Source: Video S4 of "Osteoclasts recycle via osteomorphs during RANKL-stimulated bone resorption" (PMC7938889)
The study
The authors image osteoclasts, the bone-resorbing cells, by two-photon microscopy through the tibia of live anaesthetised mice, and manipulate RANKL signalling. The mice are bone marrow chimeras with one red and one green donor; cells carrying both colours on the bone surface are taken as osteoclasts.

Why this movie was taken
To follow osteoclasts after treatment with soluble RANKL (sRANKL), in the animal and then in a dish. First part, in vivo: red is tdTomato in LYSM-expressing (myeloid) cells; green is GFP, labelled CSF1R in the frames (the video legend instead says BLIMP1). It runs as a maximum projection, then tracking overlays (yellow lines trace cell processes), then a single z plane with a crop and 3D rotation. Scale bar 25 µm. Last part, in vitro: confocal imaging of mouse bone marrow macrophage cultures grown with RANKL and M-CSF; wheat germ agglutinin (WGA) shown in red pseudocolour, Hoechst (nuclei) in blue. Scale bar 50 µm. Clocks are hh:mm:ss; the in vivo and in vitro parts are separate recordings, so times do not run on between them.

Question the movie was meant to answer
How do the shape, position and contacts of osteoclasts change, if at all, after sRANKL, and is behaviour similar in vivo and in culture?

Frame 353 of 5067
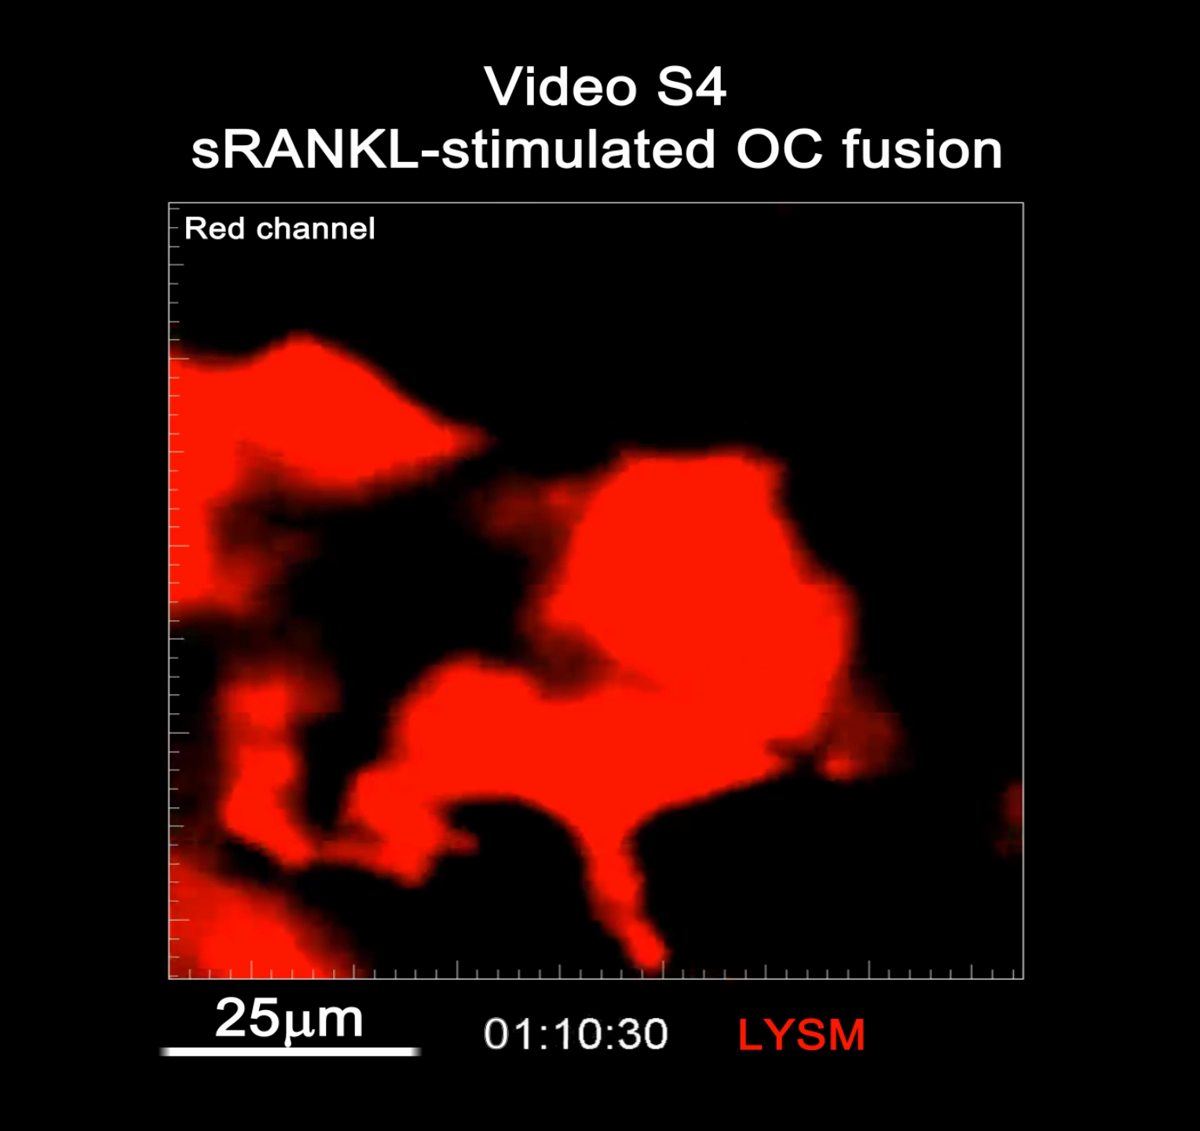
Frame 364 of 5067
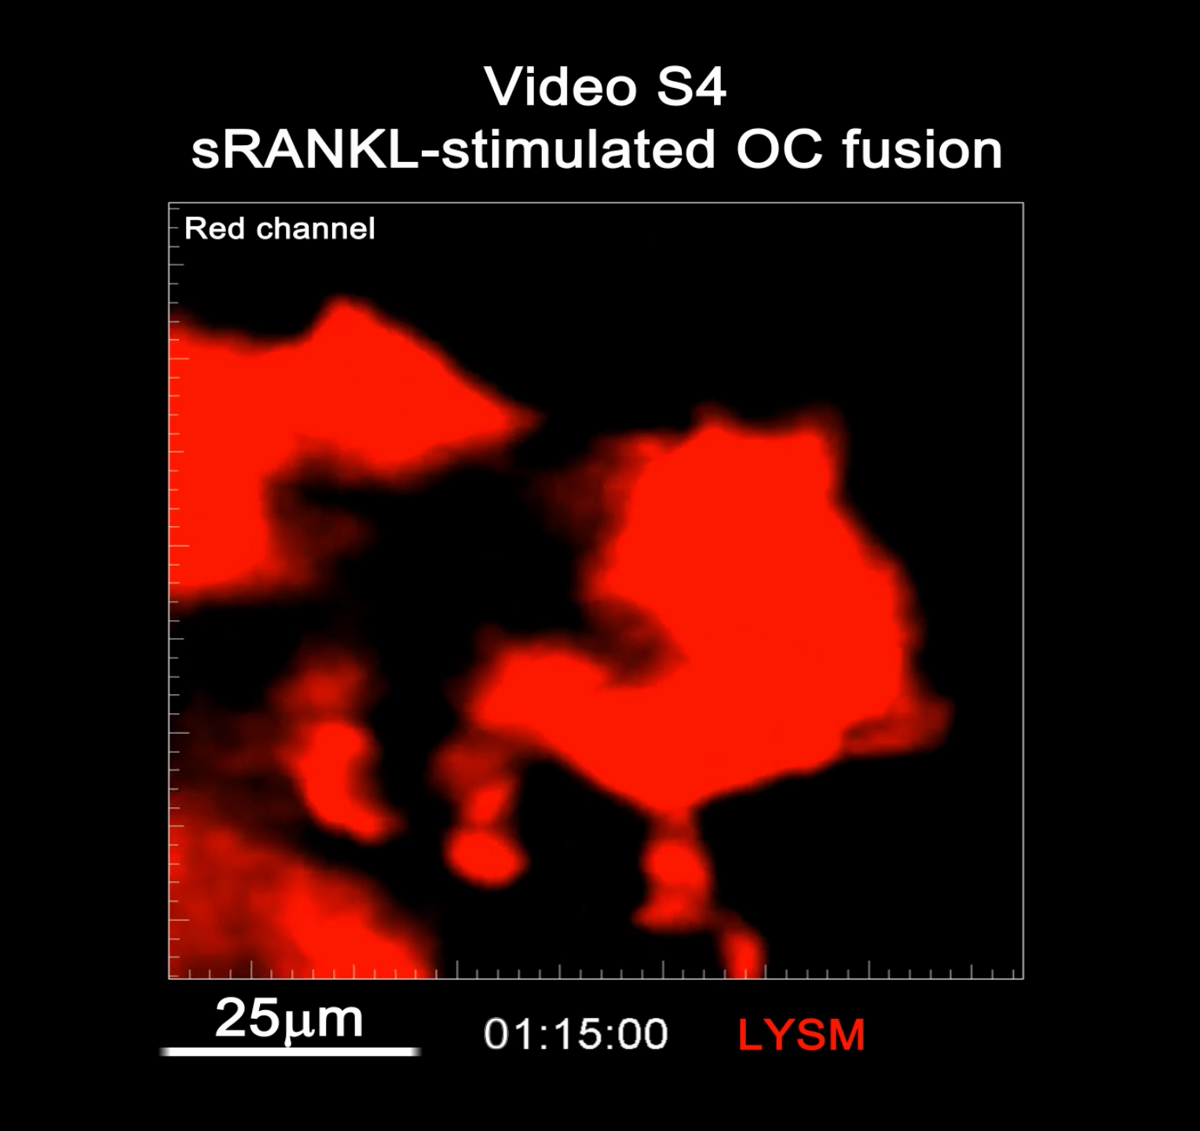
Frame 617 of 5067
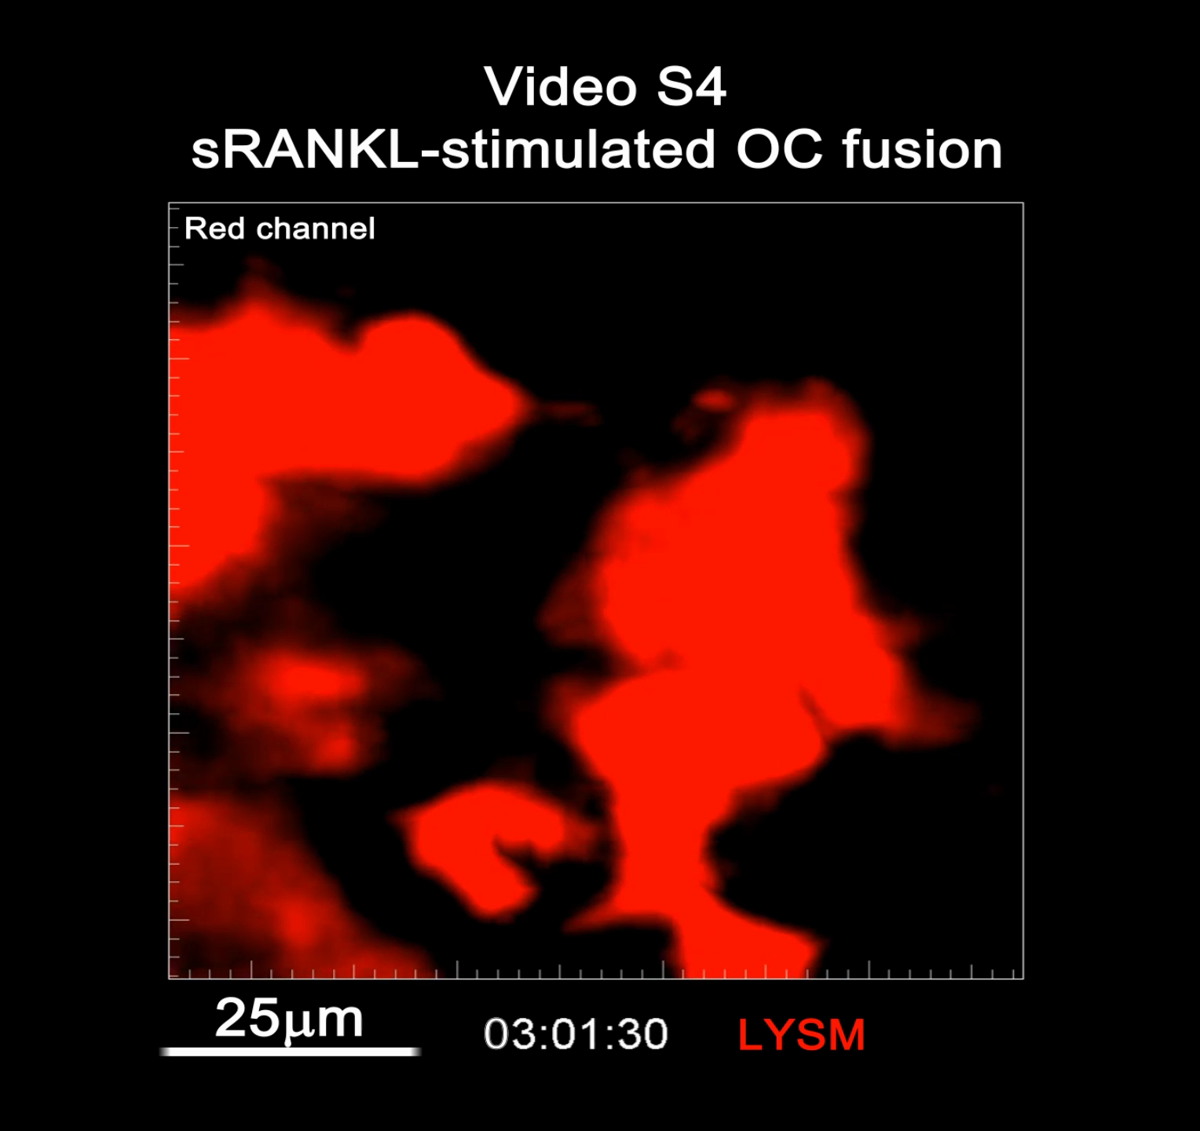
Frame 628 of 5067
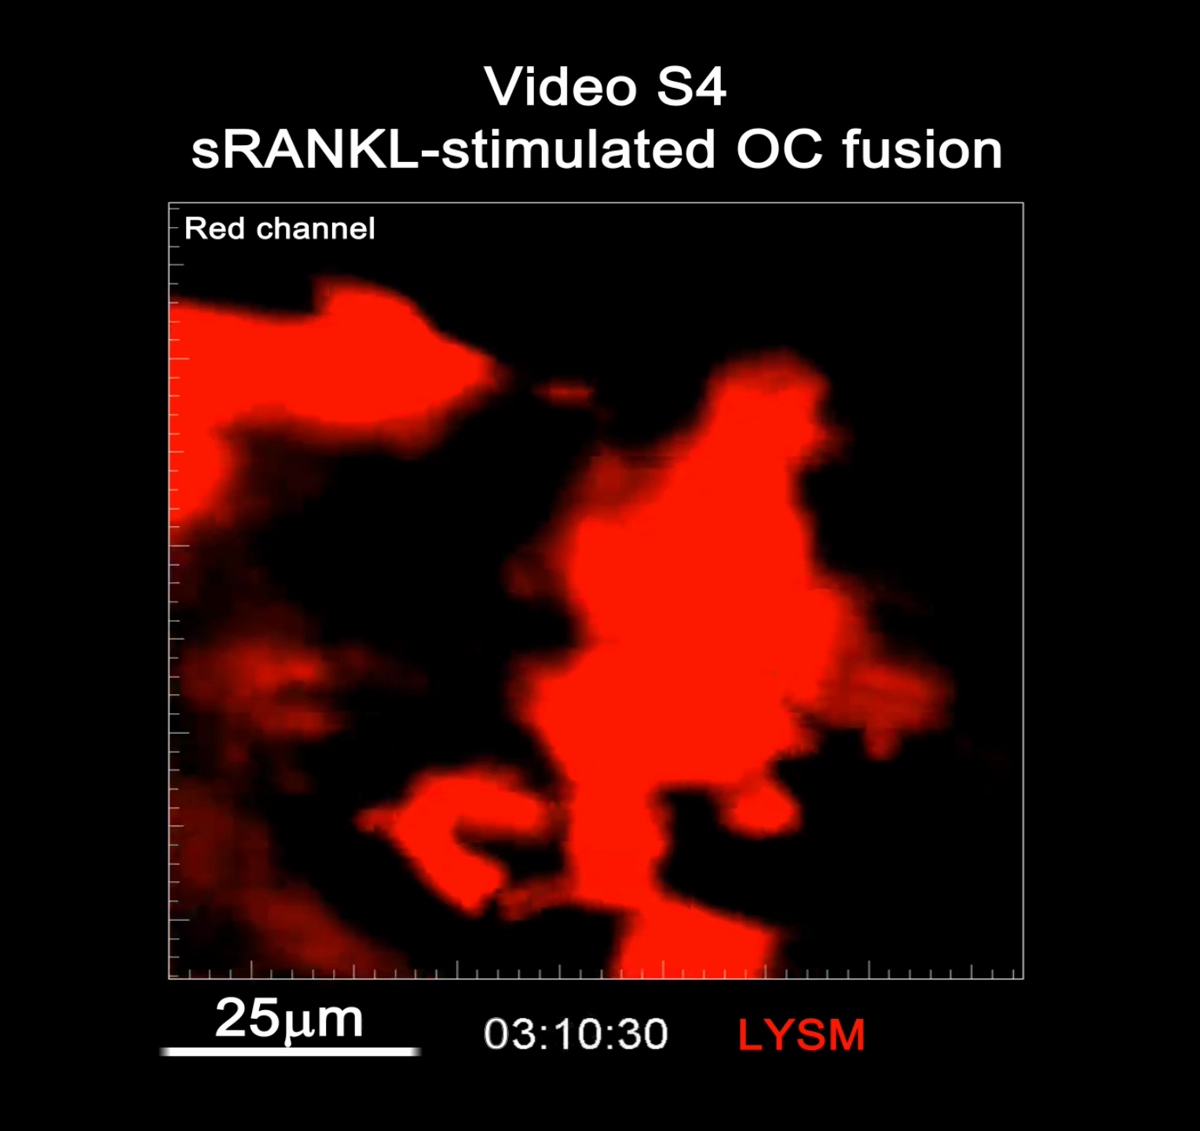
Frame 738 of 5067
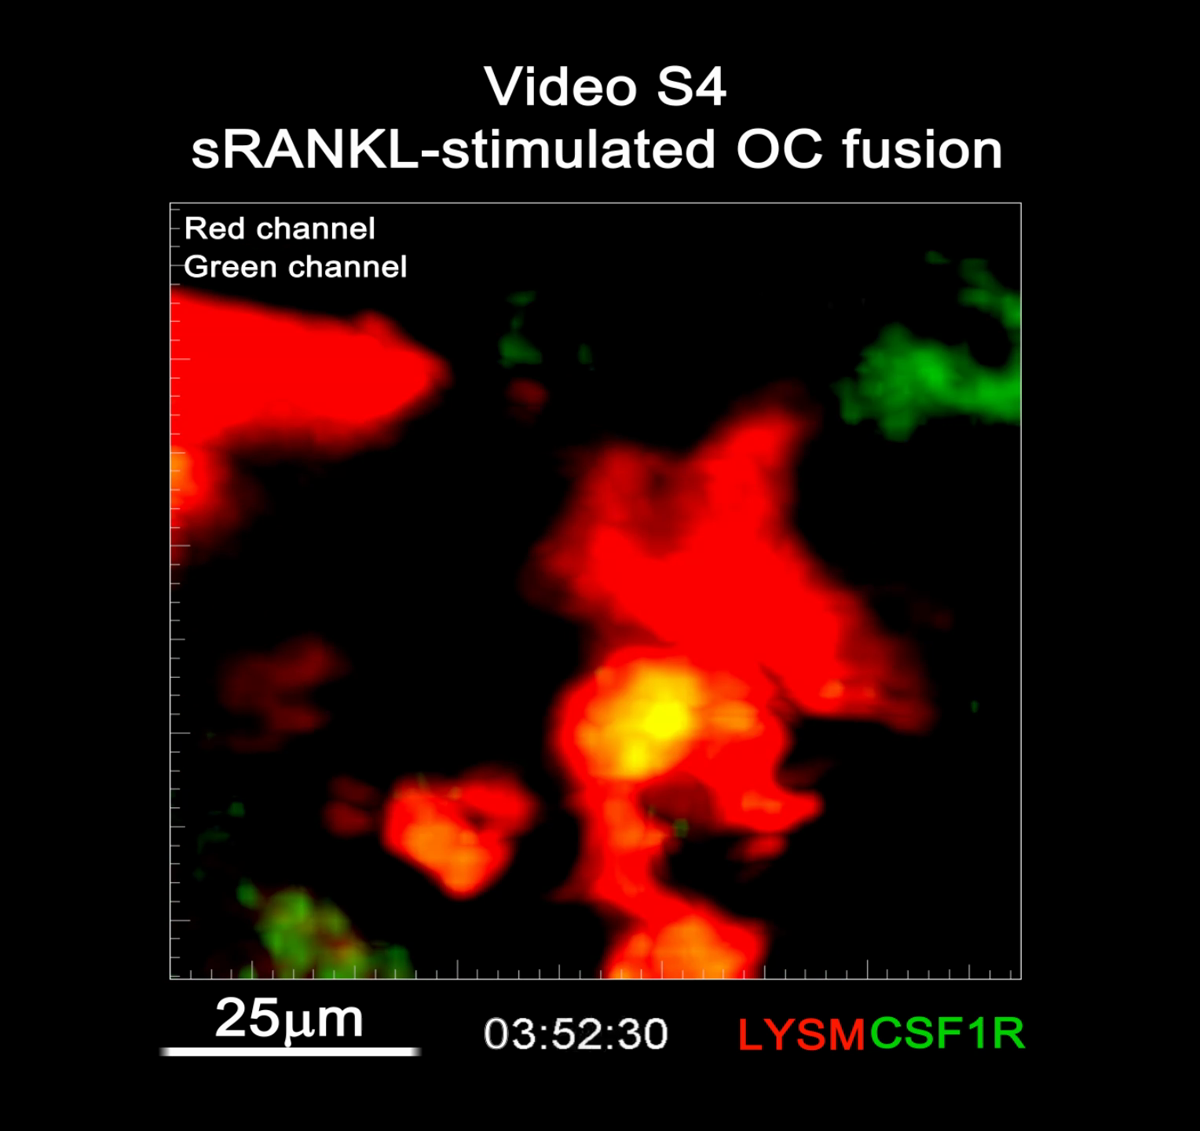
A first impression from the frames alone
A C-shaped body that seems to bud from a GFP-free arm later contains GFP. Seen: the lower cell's foot becomes a bulb, its link fades and a C-shaped body remains from about 2 h, growing to about 16 µm. At 3:52:30 it carries tdTomato and GFP. At time zero the GFP patch lay in the other half of the lower cell, and the arm that became the foot had none visible. Inference: either the shed piece took GFP-containing cytoplasm, vesicles or a nucleus before separating, or it began expressing GFP, or another dual-labelled cell merged with or replaced it. Established: osteoclasts are reported to divide into osteomorphs. Here budding would occur in one partner while it joins another cell, so fission and fusion might run at the same time, and the GFP mismatch is unexplained.

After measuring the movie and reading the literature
Fusing osteoclast appears to bud a green-marked piece
While two bone-resorbing cells seem to merge in a live mouse, one appears to pinch off a small piece that later shows the green marker; the marker normally sits in patches and was not recorded in between, so its appearance needs no special explanation.

Three tests that a shedding claim needs could not be run: green was not shown between 0:00 and 3:52:30, nuclei were not stained in the animal, and no three-dimensional series of the link is available. The claim therefore concerns one body in one movie, and its origin is inferred.

The event itself is in the frames. After soluble RANKL the left arm of the lower osteoclast grows a foot, and after about 2 h a C-shaped body of 62-134 µm² lies beside the cell. At the end it carries tdTomato and GFP. At time zero the arm had essentially no displayed GFP, while the right half of the cell did. Bleed-through is excluded, because the equally red upper cell shows no GFP at the end.

The separation is less certain. Link strength to the cell falls, returns to 249 at 1:45, falls to 41 at 2:09, returns to 193 at 3:28-3:33 and ends at 13. As a control, the lower cell's downward stalk dips to 65 before 2 h, so early dips mean nothing; later values of 5-41 lie below every control value. Repeated contact and a link moving out of view both remain possible. The single plane shows only a faint crescent, so most of the body lies at another depth.

The GFP mismatch is not a paradox. In one untreated osteoclast GFP fills a central patch and the arms look red, in Video S2 and Fig 1G. In this movie the lower cell's GFP rose 2.8-fold and shifted, while a GFP-only neighbour did not brighten. In Video S7, one cell tracked by the authors goes from 0% to 17.3% green area after fusing and separating again. Transfer during a connected phase would suffice here, but it was not seen.

A neighbour could also have contributed: a second red body touches the foot near 1:10, and a dual-labelled cell at bottom left loses signal.

The source paper's central result is osteoclast fission, fusion and recycling. Fig 2E contains the C-body as an untracked object beside the fused-cell mask, with no fission marked. Jansen et al. (PMC3349023) described thinning bridges that break and separated bodies that return and fuse. What is left is one unannotated possible shedding during a marked fusion. The gain is small. Two-colour raw stacks with nuclei from 1:10 to 3:52 would decide it.

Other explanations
1. Still one cell, joined by a link out of focus or below display, about 25%. For: re-contact at 3:28-3:33; control stalk shows false dips to 65; the single plane shows only a faint crescent of the body; the authors state weak processes are traded against saturated bodies. Against: 5-13 at 2:58 and 3:48-3:51, while the body stays bright.
2. A neighbouring cell joined or contributed, about 20%. For: a left red body touches the foot at 1:10 (link 145), with a faint bridge at 1:27-1:30 as it fades; a dual-labelled cell at bottom left loses summed GFP, 1,831,729 to 658,097, though cut by the frame edge. Against: the left body has no GFP at 0:00; no body seen crossing from bottom left.
3. New GFP expression in the piece, about 3%: not needed, untestable here.
4. Display artefact or bleed-through, about 2%: bleed-through excluded.

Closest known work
PMC7938889 (opened; source): same stimulus and labels; Fig 4A/Video S7 shows fusion and fission in one family. Differs: this bud is not annotated and overlaps the marked fusion at about 2:06.
PMC3349023 (opened; Jansen 2012): cultured mouse and isolated rabbit osteoclasts form compartments joined by thin bridges that break, and just-separated bodies can return and fuse. Same: thinning link and re-contact. Differs: in vitro, no reporters, nuclei seen.
PMC9718877 (opened): review of recycling.
PMC3397214 and PMC6033910: search results only, not opened.
Left as new: one unannotated possible example of shedding during a fusion in vivo.

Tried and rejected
TdTomato bleed-through: rejected, saturated upper cell has no GFP at 3:52:30. Global green gain rise: not supported, reference fell to 0.57 and upper-cell GFP fell to 0. Early break at 1:15-1:34 as evidence of fission: rejected, within the control stalk's range of 65-249. Clean permanent separation at 2 h: rejected, re-contact at 3:28-3:33. GFP-free arm as an anomaly: rejected, patchy GFP in S2, S3 and Fig 1G. Following GFP arrival: not possible, frames between are red only. Depth: rotated crop omits most of the body.

